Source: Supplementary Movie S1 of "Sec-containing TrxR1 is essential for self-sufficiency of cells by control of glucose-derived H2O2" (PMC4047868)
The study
The authors compare immortalized mouse embryonic fibroblasts (MEFs) that have TrxR1 (Txnrd1 fl/fl, functionally wild type), lack it (Txnrd1 -/-), or lack it and re-express either the selenocysteine-containing enzyme or a cysteine-substituted variant, and ask how the enzyme affects cells growing alone.

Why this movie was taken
It is one of four movies (S1-S4) following single cells kept apart from one another. Cells were plated on fibronectin-coated 80 × 15 µm micropatterns on glass, unattached cells were washed off 30 min after seeding, and the rest were kept in high-glucose DMEM (25 mM) at 37 °C. Transmitted light (DIC), 20× objective, no fluorescent marker; one field. One image every 30 min for 60 h (120 frames). No clock or scale bar is visible in the frames supplied. The genotype is not labelled; from the file order it is probably the parental Txnrd1 fl/fl line, but this is unsure.

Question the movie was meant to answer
What happens to individual, initially isolated MEFs over 60 h, and when?

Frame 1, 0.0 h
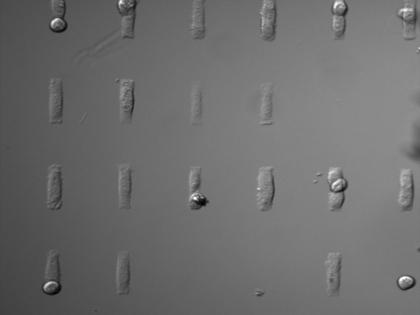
Each mouse embryonic fibroblast here lives on its own fibronectin stripe. Its integrins bind the fibronectin and connect to actin, so adhesion shapes the cell and supports survival and growth signalling, while the bare glass between stripes keeps it from its neighbours. Inside, TrxR1 uses NADPH to keep thioredoxin reduced, which in turn supports peroxiredoxins and ribonucleotide reductase. A lone cell must handle its own peroxide and gets little help from neighbours' secreted factors, so the experiment asks whether it survives, divides or dies in high glucose. No label reports redox state; only shape and cell number can be read.

Most cells have already attached and flattened into rectangles that fill their stripes. The contrast comes from the cells themselves, since vacant stripe positions show almost nothing; the palest rectangles are probably very thinly spread cells. Several stripes also carry a refractile, rounded cell at one end or on top of a spread cell, so not every cell is strictly alone. These could be late-attaching, mitotic or dying, and one frame cannot decide. One dark, granular, irregular body against a spread cell looks more like a dead cell or debris. Nothing yet shows how isolation affects the spread cells.

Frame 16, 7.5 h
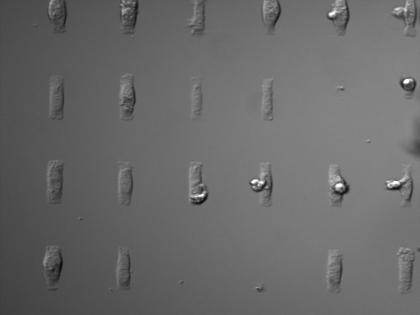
Fibroblasts already divide on their stripes while late arrivals finish attaching, so the first hours combine adhesion remodelling with proliferation. In the bottom row, the second cell rounds up completely by 2.5 h, is two bodies end to end across a furrow at 3–3.5 h and flattens by 4 h. That order fits mitotic rounding, cytokinesis and re-spreading, with both daughters kept on one stripe. The first third-row cell becomes two refractile bodies at 3 h and is flat again at 3.5 h, a probable division, though a brief contraction could look similar.

The free round cell at the end of the bottom row spreads within 1–1.5 h, as expected when integrin engagement lets actin push out lamellipodia; a small refractile body stays on it until 6.5 h. The dark granular body was probably alive, correcting my earlier note: it gives way to a thick, spread cell by 2 h, which contracts again near 6 h.

From 7 h, lobed refractile bodies sit beside spread cells on two stripes in the third row. These are probably cells losing a contest for adhesive area or dying by blebbing; shape alone cannot decide. A rounded cell also appears at a previously vacant site from 6 h, likely carried in by medium. Most singly occupied stripes barely change, so isolation has not yet caused widespread loss.

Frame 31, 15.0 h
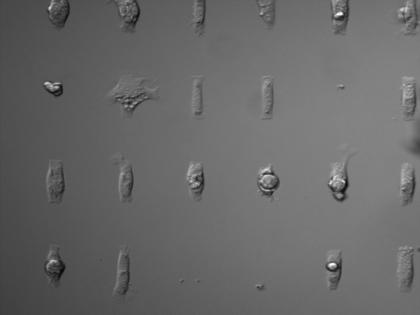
Isolated fibroblasts complete division cycles on their stripes. In the third row, the second cell rounds up by 10 h, is two separate daughters by 10.5 h, and the daughters have re-spread along the shared fibronectin by 12 h. The fifth bottom-row cell contracts at 10 h, shows paired refractile bodies at 10.5 h and is flat at 11 h, a probable second division. Cortical actomyosin and loosened adhesions normally drive such rounding.

The first cell of the second row differs: it is a smooth sphere from 12 to 14.5 h and becomes lobed at 15 h. A prolonged mitosis ending in cytokinesis and death by blebbing both fit, and the next hours must decide. Its neighbour begins to fan out beyond its stripe at 11.5–12.5 h, returns to it at 14 h and fans out again, and the third top-row cell also reaches off its stripe near 12 h. Adhesion to the bare glass is therefore possible from about 12 h, probably through matrix or serum proteins deposited there, and it is reversible.

The late arrival at the end of the second row fills its stripe by 11 h. The lobed bodies on the last third-row stripe come and go over a spread cell, weakening my earlier death reading there. Another stripe shows nested contours from 13.5 h, possibly one cell enclosing or overlying another.

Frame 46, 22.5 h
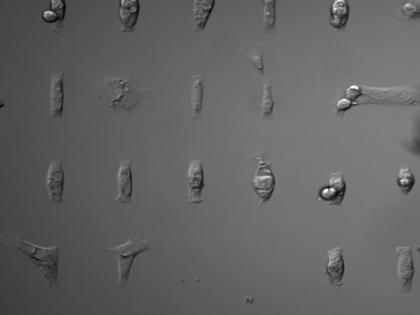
The fibroblasts are now proliferating and escaping their stripes, so isolation is breaking down through division and migration. The first cell of the second row settles its open fate: a small round body sits above a flat cell at 15.5–16 h and the stripe is filled again by 16.5 h, so the lobes at 15 h were probably cytokinesis after more than 2 h of rounding. In that row, the fourth cell stays flat until 20 h, is round at 20.5–21 h, two bodies at 21.5 h, and by 22.5 h one daughter holds the stripe while the other spreads just off it.

In the bottom row, the last cell rounds at 17 h and is two bodies at 17.5 h; a cell on the second stripe rounds at 21 h and is a pair at 21.5 h beside a flat companion. The second second-row cell rounds at 16.5–17 h and re-spreads as a two-lobed sheet, perhaps another division.

At the second row's end, a cell leaves its stripe by 16 h and pushes a broad lamella onto the vacant neighbouring site by 19.5–20 h, where fibronectin probably offers firmer traction. It or a companion is one round body at 22 h and a pair at 22.5 h, fitting division beside a still-stretched cell. The crowded third-row stripes keep rounding and remodelling, with no clear deaths.

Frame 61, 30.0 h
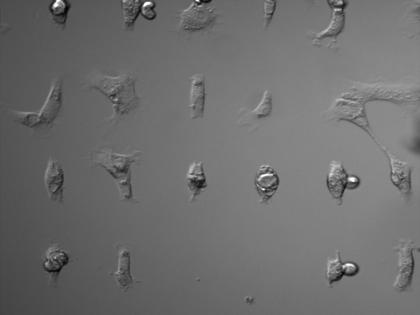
The fibroblasts now contact one another by crossing the gaps, so migration joins division in ending isolation. Rac-driven protrusion probably finds the next stripe, and actomyosin then pulls the cell across or back. The fourth second-row cell's off-stripe daughter stays tethered to its stripe from 24 to 25.5 h while reaching toward the third stripe. At 26 h the tether is gone and the third stripe holds two bodies, so the daughter has probably settled beside that stripe's occupant.

Division also continues. The second bottom-row stripe carries a single sphere at 26.5 h, a pair at 27 h and two spreading cells at 27.5 h. Two pear-shaped refractile bodies at the foot of the second third-row stripe at 25 h, where a cell from below had arrived, are probably daughters too. Cells on these two stripes stretch into contact, then separate by 30 h, so bridging is reversible.

At the end of the second row, the refractile pair spreads by 23–24 h, as daughters would. One cell there rounds at 25 h and is flat by 25.5 h, probably a brief contraction. By 29–30 h a thin process links this group to the last third-row stripe, and a cell from outside the field reaches the second row's first cell. The nested cells in the third row turn lobed at 26–29 h but regain their nested contour, which argues against simple death. No clear loss is visible.

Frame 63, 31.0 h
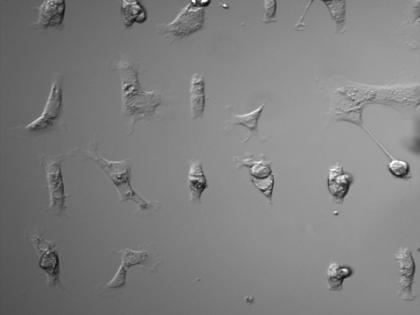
The fibroblasts keep testing the space between stripes, and one bridging cell now gives up most of its adhesion. The last third-row cell is still spread at 30.5 h but round and refractile by 31 h, with the thin process to the second-row group still attached and taut. Such fast rounding fits mitotic entry, with the process held as a retraction fibre, but contraction after lost adhesion or early death could look the same; daughters or re-spreading would decide.

The nested third-row pair opens into two stacked bodies with a ruffling edge, supporting one cell overlying or enclosing another, though a large vacuole is not excluded. In the bottom row, the second stripe's occupants are two lobes joined at a narrow waist from 30.5 h. The last rounding here was at 26.5–27 h, so these are probably the daughters of that division still sharing the stripe, now pulling apart.

Protrusion remains reversible: the last bottom-row cell reaches upward at 30.5 h and withdraws by 31 h, while the second third-row cell extends a process toward its first-column neighbour.

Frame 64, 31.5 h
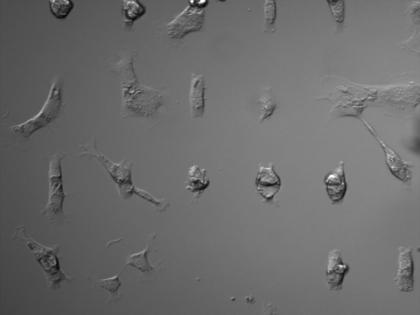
The bridging fibroblast recovers its adhesion rather than dying. The last third-row cell, round at 31 h, is a spindle along its stripe half an hour later, still tethered to the second-row group. Its rounding lasted under an hour and left no visible daughters, so the mitotic reading weakens; probably actomyosin contraction outpaced its adhesions until integrins re-engaged the fibronectin.

In the bottom row, the second stripe's two lobes are now two small spread cells pulling apart across the old waist, confirming two cells but not when they arose. A thin scrap left nearby is probably membrane torn off during retraction. In the third row, a sharp transverse boundary now divides the nested pair, favouring two abutting cells over a vacuole.

The fourth second-row cell abandons its off-stripe protrusions and shrinks to a small, blurred body at its stripe, perhaps partly lifted from the glass. The first cell of the top row rounds up, and the third third-row cell becomes lobed; division, detachment and death all remain possible for these.

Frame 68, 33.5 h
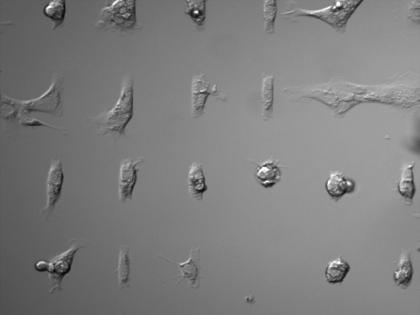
The fibroblasts use the fibronectin stripes as refuges, repeatedly losing and regaining them. The fourth second-row cell, which I thought might be lifting off, crawls above its stripe by 32.5 h and refills it by 33.5 h, so it was migrating. In the bottom row, the two small cells regroup and then separate. One keeps the second stripe while the other settles on the vacant third, so migration restores single occupancy here.

The last third-row cell loses its tether by 32 h, rounds again at 32.5 h and partly re-spreads, without visible daughters. The second third-row cell reaches the first-column group at 33 h but is back on its stripe half an hour later, probably because actomyosin contraction outpulled weak adhesions on the glass.

The nested third-row pair regains a round body inside a ring, weakening my abutting-cells reading; engulfment or a vacuole remain possible. The fifth bottom-row cell rounds only at 33.5 h, so mitosis cannot yet be judged. No definite death is visible.

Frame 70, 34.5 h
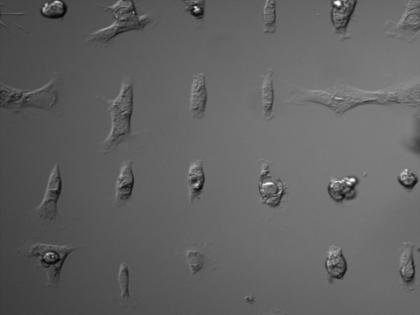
Contraction and re-adhesion now cycle within about half an hour in several fibroblasts, too fast and too often for successive mitoses. The last third-row cell refills its stripe at 34 h and is a compact ball again by 34.5 h; the first top-row cell likewise spreads, then re-rounds. Probably actomyosin tension repeatedly overcomes integrin adhesion in cells that remain alive. The fifth bottom-row cell, whose rounding I left open as possible mitosis, re-spreads by 34 h without clear daughters, so contraction is likelier.

Other cells return to their fibronectin: the fifth top-row cell withdraws its long arm, and the third second-row cell retracts its side process. Meanwhile the second top-row cell sends out a broad new arm.

In the bottom row's first group, the protruding round body moves onto the spread cell, favouring overlap or engulfment over a stable bleb. The fifth third-row cluster becomes multilobed, which could be crowded cells or death-associated blebbing.

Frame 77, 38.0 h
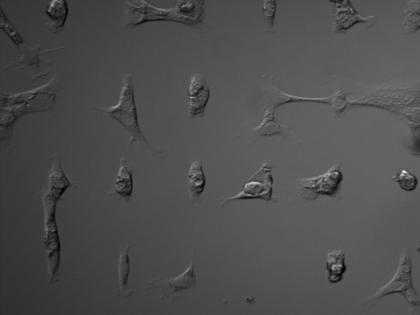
The fibroblasts are building larger contact networks, and several refractile clusters prove to be living cells under contraction. The fifth third-row cluster stays multilobed until 36 h, then sends out a flat, ruffling lamella by 37 h. This weakens my blebbing-death suggestion and favours crowded cells re-engaging fibronectin, although one member could still be dying.

Migration also changes who occupies the stripes. The fourth second-row cell leaves its stripe and is small and rounded off it at 36 h. By 36.5 h a cell is back there, probably the same one, and at 37 h it is joined to the row's end group by a taut process. The second and third top-row cells join by 35.5 h, and an arm from them reaches the third second-row stripe at 37 h. That stripe, which has probably held two cells since 26 h, contracts into distinct lobes by 37.5 h as the arm disappears; a migrant may have joined, but the existing pair could explain the lobes. In the first column, the lower two cells reconnect and align end to end.

The nested third-row body travels within its spreading host, consistent with engulfment or a vacuole. The fifth bottom-row cell becomes lobed at 36.5–37 h; division, blebbing and crowding remain possible.

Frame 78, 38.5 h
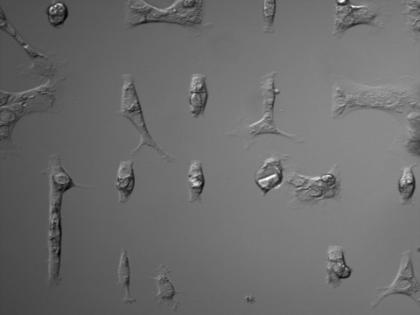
The long fibroblast bridge in the second row breaks within this half hour, and both sides fall back onto fibronectin. The fourth cell loses its taut process and lengthens along its stripe, with a small bead on its flank that is probably retracted membrane. The end group now finishes in a broad, straight edge along the fifth stripe. Probably actomyosin tension exceeded the thin process's adhesion to its partner or the glass, while fibronectin-bound integrins held.

Other cells show the same balance shifting both ways. The last third-row cell, a ball at 38 h, spreads back along its stripe without visible daughters, and the neighbouring cluster flattens enough to show several contours, supporting crowded living cells. The nested third-row pair instead withdraws its arm and contracts, with a sharp transverse boundary returning, so two abutting cells again compete with engulfment or a vacuole. The first top-row cell rounds into a lobed ball whose fate is open. The third bottom-row cell slips off its stripe, so its single occupancy was temporary.

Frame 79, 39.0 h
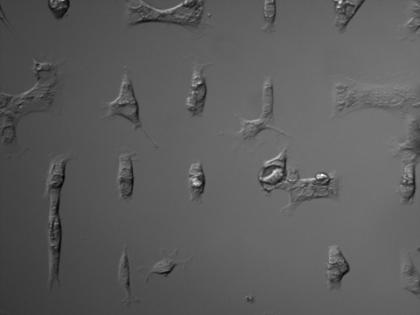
The fibroblasts rebuild contacts even as other bridges fail, showing that contraction has not cost them the ability to protrude and re-adhere. The last third-row cell lengthens along its stripe, and a ruffled extension from the second-row end group now reaches its upper end. The fifth third-row cluster flattens into a taut sheet touching the nested pair. One refractile body remains on top, perhaps a cell still poorly attached.

The nested pair sends out a pointed arm while its boundary curves into an inner body beside a hollow, shifting the balance back toward engulfment or a vacuole over two abutting cells.

Elsewhere, actomyosin probably wins: the process reaching the first second-row group from above is lost, and the second cell in that row pulls in its long foot, leaving a thin retraction fibre. The fifth bottom-row cell's lobes smooth into one bulge, weakening the blebbing-death reading. The first top-row cell stays rounded without visible daughters, its fate open.

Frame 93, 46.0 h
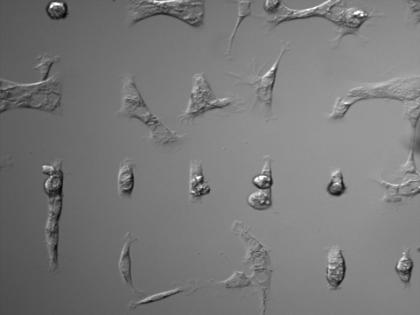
The fibroblasts keep dividing even off the stripes, while a few stay contracted or lobed long enough to raise the possibility of death. The wandering cell in the bottom row is a single sphere at 42 h and two equal, refractile bodies at 42.5 h, most likely daughters. This suggests that fibronectin confinement is not needed for division. A migrant from below also settles the vacant fourth stripe there, joined by a second cell by 43 h.

The nested third-row cells keep their ring-like form, draw into one oval mass at 45 h and appear as two stacked bodies by 45.5 h. That makes a vacuole alone less likely and favours two cells, perhaps an engulfed one escaping, though a division at this moment or large blebs remain possible.

The fifth third-row cluster loses its bridge by 42 h and stays compact, far longer than earlier half-hour contractions. The third cell in that row carries clustered refractile lobes from 41.5 h beside flat cytoplasm, possibly a dying partner, but the lobes keep changing between frames, whereas dead cells in a companion movie shrink and then freeze. The top row's lobed fifth cell instead joins a spread bridge, so lobing alone does not mean death. The bottom-row end bridge breaks between 45.5 and 46 h, leaving both cells contracted.

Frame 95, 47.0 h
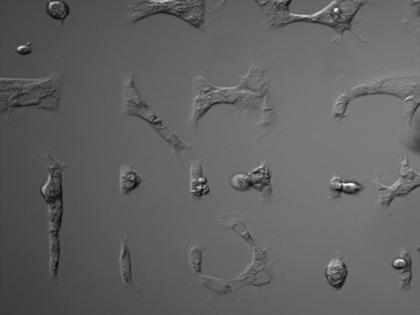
The fibroblasts swap contacts within half an hour, and suspected dying cells show renewed activity. In the second row, the third cell's arm meets its neighbour by 46.5 h and both share a broad bridge by 47 h, probably because Rac-driven lamellae gained a hold before tension pulled them back. In the bottom row, the slender migrant probably pulled itself onto the vacant third stripe by 46.5 h, while the neighbouring cell's lamella reaches that stripe's lower end.

The fifth third-row cluster, whose long compaction suggested death, turns lobed and then extends a refractile body toward the last cell, leaving a flatter part on the stripe. That favours living, crowded cells, though a detaching body is possible.

The nested pair spreads as a sheet, then recontracts into a granular cell with a smooth ball alongside: two cells, or one dying with a large bleb. The process above the second row's first group proves to be a small separate cell: it stands apart as a spread triangle at 46.5 h, and the small refractile ball nearby at 47 h is probably the same cell contracted after losing its hold on the glass.

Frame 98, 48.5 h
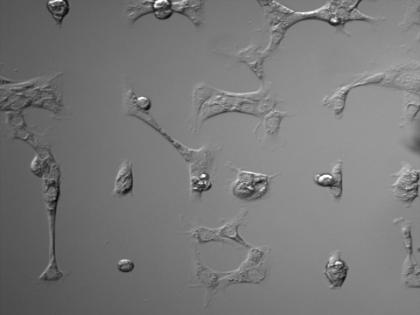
The fibroblasts extend and tighten their contact network, while several cells round up inside it. The second second-row cell reaches the third third-row stripe by 48 h and broadens there as its middle thins, probably because fibronectin anchors the new front while actomyosin pulls. The refractile lobes already on that stripe stay unspread, so death remains possible for them. In the first column, protrusions from above and below meet by 48.5 h. A cell also leaves the fourth second-row stripe and meets an arm descending from the top row.

In the group spanning the second and third top-row stripes, a large round body sits between the spread arms at 48 h and looks two-lobed across a furrow at 48.5 h, so mitosis with cytokinesis is likely, although the field edge cuts the view. A round body also appears on the second second-row stripe, and the second bottom-row cell, spread until 48 h, rounds into a small ball; both fates are open.

In the fifth third-row cluster, the refractile body swings across the stripe but stays attached as its partner re-spreads, so detachment looks less likely. The nested pair flattens yet keeps internal boundaries, again favouring two cells.

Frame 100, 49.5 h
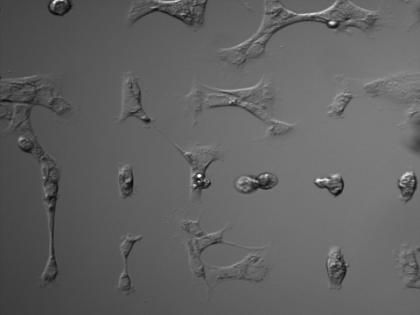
The fibroblasts probably complete a division here while tension breaks several bridges. The second bottom-row cell, a compact ball at 48.5 h, becomes two attached bodies with a narrow waist by 49 h and then two spreading cells joined by a thin strand. That order fits mitotic rounding, cytokinesis and daughters crawling apart along fibronectin, settling its open fate. The two-lobed body in the top-row group flattens by 49 h, as re-spreading daughters would, though crowding hides them.

The nested third-row pair contracts at 49 h, then emerges as two equal, touching spheres. This supports two cells over a vacuole, though a new division could look the same.

The second second-row cell withdraws to its stripe, leaving a thread to a spread triangular cell, so that bridge probably involved two cells. Its round body re-spreads, arguing against death. The second-row end bridge thins and breaks, stranding a small cell near the fifth stripe, and the top-row arm retracts. The lobes on the third third-row stripe stay unspread but still shift, so their fate is open.

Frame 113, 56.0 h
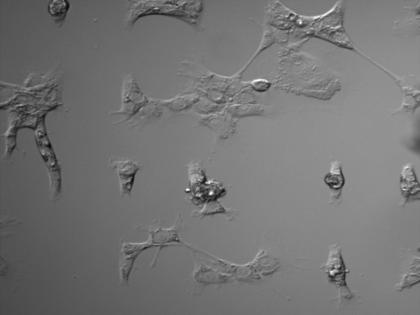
The fibroblasts now gather into multicellular groups, with tension emptying some stripes as migration fills others. The nested third-row pair spreads by 50 h, stretches toward its neighbour and joins it by 52 h. It then recoils into one granular clump by 56 h, leaving its own stripe empty. A small cell also leaves the bottom-row group at 54 h and reaches this clump by 55.5 h. Refractile lobes persist there, so death of one member remains possible, but crowding hides which.

The second second-row cell holds both neighbouring groups at 55 h but has lost the first-column bridge by 56 h, probably because contraction beat its weaker attachment. The first-column cell's long foot also withdraws from the bottom row. A very thin, broad migrant passes the fifth second-row stripe toward the top-row group; the small cell stranded there can no longer be distinguished.

The bottom-row daughters lose their strand by 50.5 h, regroup and are strung together again at 53 h, so that strand was not necessarily a cytokinetic remnant. The new refractile oval in the second row could be mitotic or contracting.

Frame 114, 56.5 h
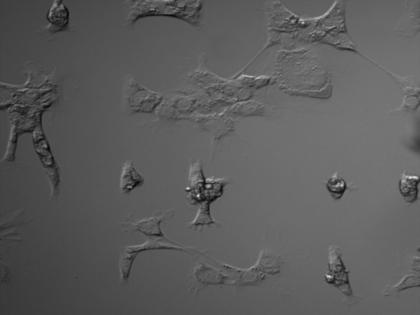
The fibroblasts in contact with neighbours broaden their sheets this half hour, while several left alone on stripes contract. In the second row, the second cell's narrow bridge widens into a continuous sheet with the third-stripe group, probably because lamellae gained adhesive area on the glass. The refractile oval there flattens into an elongated body, so transient contraction now looks likelier than mitosis, although very rapid mitotic exit is not excluded. The thin migrant pulls in its leading lobe and squares up, with a thicker ridge along its lower margin, consistent with stalled protrusion and edge retraction.

The third-row clump opens into a cross with a longer foot. At least one member is therefore still adhering and pulling, while the refractile lobes remain possible death. The second and last third-row cells shorten, and the fifth's cluster loses most of its flat ends to become a ball, its fate open. In the bottom row, a small triangular cell pulls above the arched process, showing that this bridge contained at least two cells.

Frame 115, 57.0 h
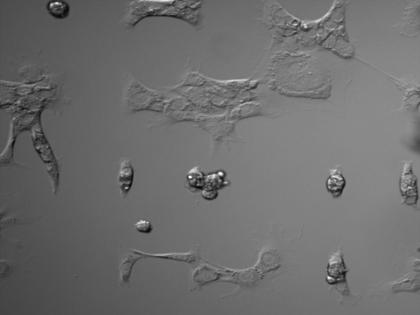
The fibroblasts with little adhesive area contract sharply, while those in the large second-row sheet stay spread, probably because their tension is shared among many adhesions and neighbours. The third-row clump loses both its upper arm and its long foot within half an hour and collapses into several refractile lobes. Actomyosin recoil after adhesion failure would act this fast; blebbing death is also possible, and the lobes may be separate cells.

The small triangular cell in the bottom row pulls free and rounds into a ball, leaving the process beside it intact, which confirms that they were different cells. The first top-row cell also loses its remaining flat margin and becomes a smooth sphere. Mitosis or contraction could explain either cell, and no daughters are visible.

The second-row sheet loses its thin link to the top-row group, and its upper edge becomes a taut arc. Contraction remains reversible elsewhere: the second and last third-row cells lengthen along their fibronectin, and the fifth's ball regains short ends, weakening a death reading.

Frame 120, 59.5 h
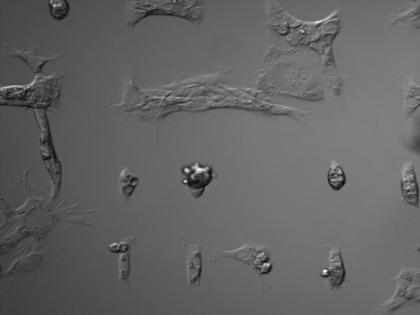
The fibroblasts end much as they have lived here, with tension separating some neighbours while adhesion joins others. In the bottom row, the arched process fails by 57.5 h and the next bridge thins to a thread before parting by 59 h. The second, third and fourth stripes each regain cells, probably because actomyosin outpulled weak adhesions on glass while integrins held fibronectin.

The small ball nearby flattens slightly at 57.5 h and is compact again from 58 to 59 h; at 59.5 h its site is empty and two equal spheres sit atop the second stripe. Division of a drifting mitotic cell is plausible, but blebbing or displaced fragments are possible. Very thin, broad cells with long fringed edges enter the first column from outside by 58–59.5 h, so immigration still adds neighbours.

The second-row sheet retracts its pointed foot by 58 h, then elongates until it meets the thin migrant. The first top-row cell re-spreads by 58.5 h and rounds again by 59.5 h, favouring contraction over mitosis. The lobed third-row clump regains a small foot, so at least one member probably lives, though it stays blebbed and its full fate is unresolved.

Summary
Fibronectin gives each fibroblast a place to adhere; integrins hold it there while actin protrudes and actomyosin pulls. TrxR1 supports redox balance and DNA precursor supply, but nothing here reports its activity. At 0 h most cells had filled their stripes, and some stripes carried more than one cell. Cells divided from the start: one bottom-row cell was round at 2.5 h and two daughters at 3 h, and one third-row cell was round at 10 h, two daughters at 10.5 h and re-spread by 12 h. Other probable divisions came near 10.5, 15, 17.5, 21.5 (two), 22.5, 25, 27, 42.5 and 49 h.

From about 11.5–12.5 h cells fanned onto the glass, and by 20–30 h they bridged between stripes. Cells then repeatedly rounded and re-spread, often within half an hour, probably as tension overcame adhesion. Bridges formed and broke, emptying some stripes and filling others, and cells entered from outside. By 59.5 h a long second-row sheet, smaller groups and single cells coexisted. Many rounded or lobed bodies that looked like dying cells re-spread. The persistently blebbed third-row clump is the best candidate for death, but it was still changing shape near the end.

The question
The movie answers this partly. Initially spread fibroblasts show no definite death; many divide, and many migrate into contact. Clear round-then-paired sequences occur at 2.5–3.5, 10–12, 20.5–22.5, 26.5–27.5, 42–42.5 and 48.5–49.5 h. Adhesion outside the stripes is evident by 12 h, bridging by 20–30 h and larger groups by 48.5–59.5 h. There is no wave of death. The contrast is supplementary movie S2 (genotype also unlabelled), where most cells shrink within the first day or two and then stay motionless, do not re-spread and form no network. Spot-checked compact bodies there hardly change between frames for the last 35 h or more, whereas the lobed clump here changes throughout.

Survival of strictly isolated cells over the full 60 h cannot be judged, because some stripes began with several cells, divisions and contacts added neighbours and cells entered from outside. Half-hour sampling also loses identities. With genotype uncertain in both movies, the comparison shows what death looks like on these stripes, not what TrxR1 contributes.

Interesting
First, the fourth third-row stripe held a round body within a ring for many hours, then two stacked bodies at 45.5 h and two spheres at 49.5 h. This could be one cell engulfing and releasing another; in adherent tumour cells, 4 of 13 engulfed cells later escaped (PMC5624876). Confidence is low to moderate, since overlap, a vacuole or late division could contribute. Confocal imaging of two differently labelled populations would decide.

Second, several cells round and re-spread within about half an hour without visible daughters, which suggests cycles of contractility and adhesion loss. In HeLa cells, partial loss of adhesion triggers ROCK-dependent rounding that resembles mitotic rounding (PMC10165398). Confidence is high for reversible rounding but moderate for the mechanism. Faster imaging with histone and myosin reporters, plus ROCK or myosin inhibition, would separate it from mitosis.

Third, cells increasingly use the bare glass, perhaps after depositing matrix or as serum proteins adsorb. Confidence is high for the behaviour and low for the cause. Fibronectin staining over time, serum-depleted medium, fibronectin-deficient cells and a more durable passivating coating would test this, and keep cells truly isolated.

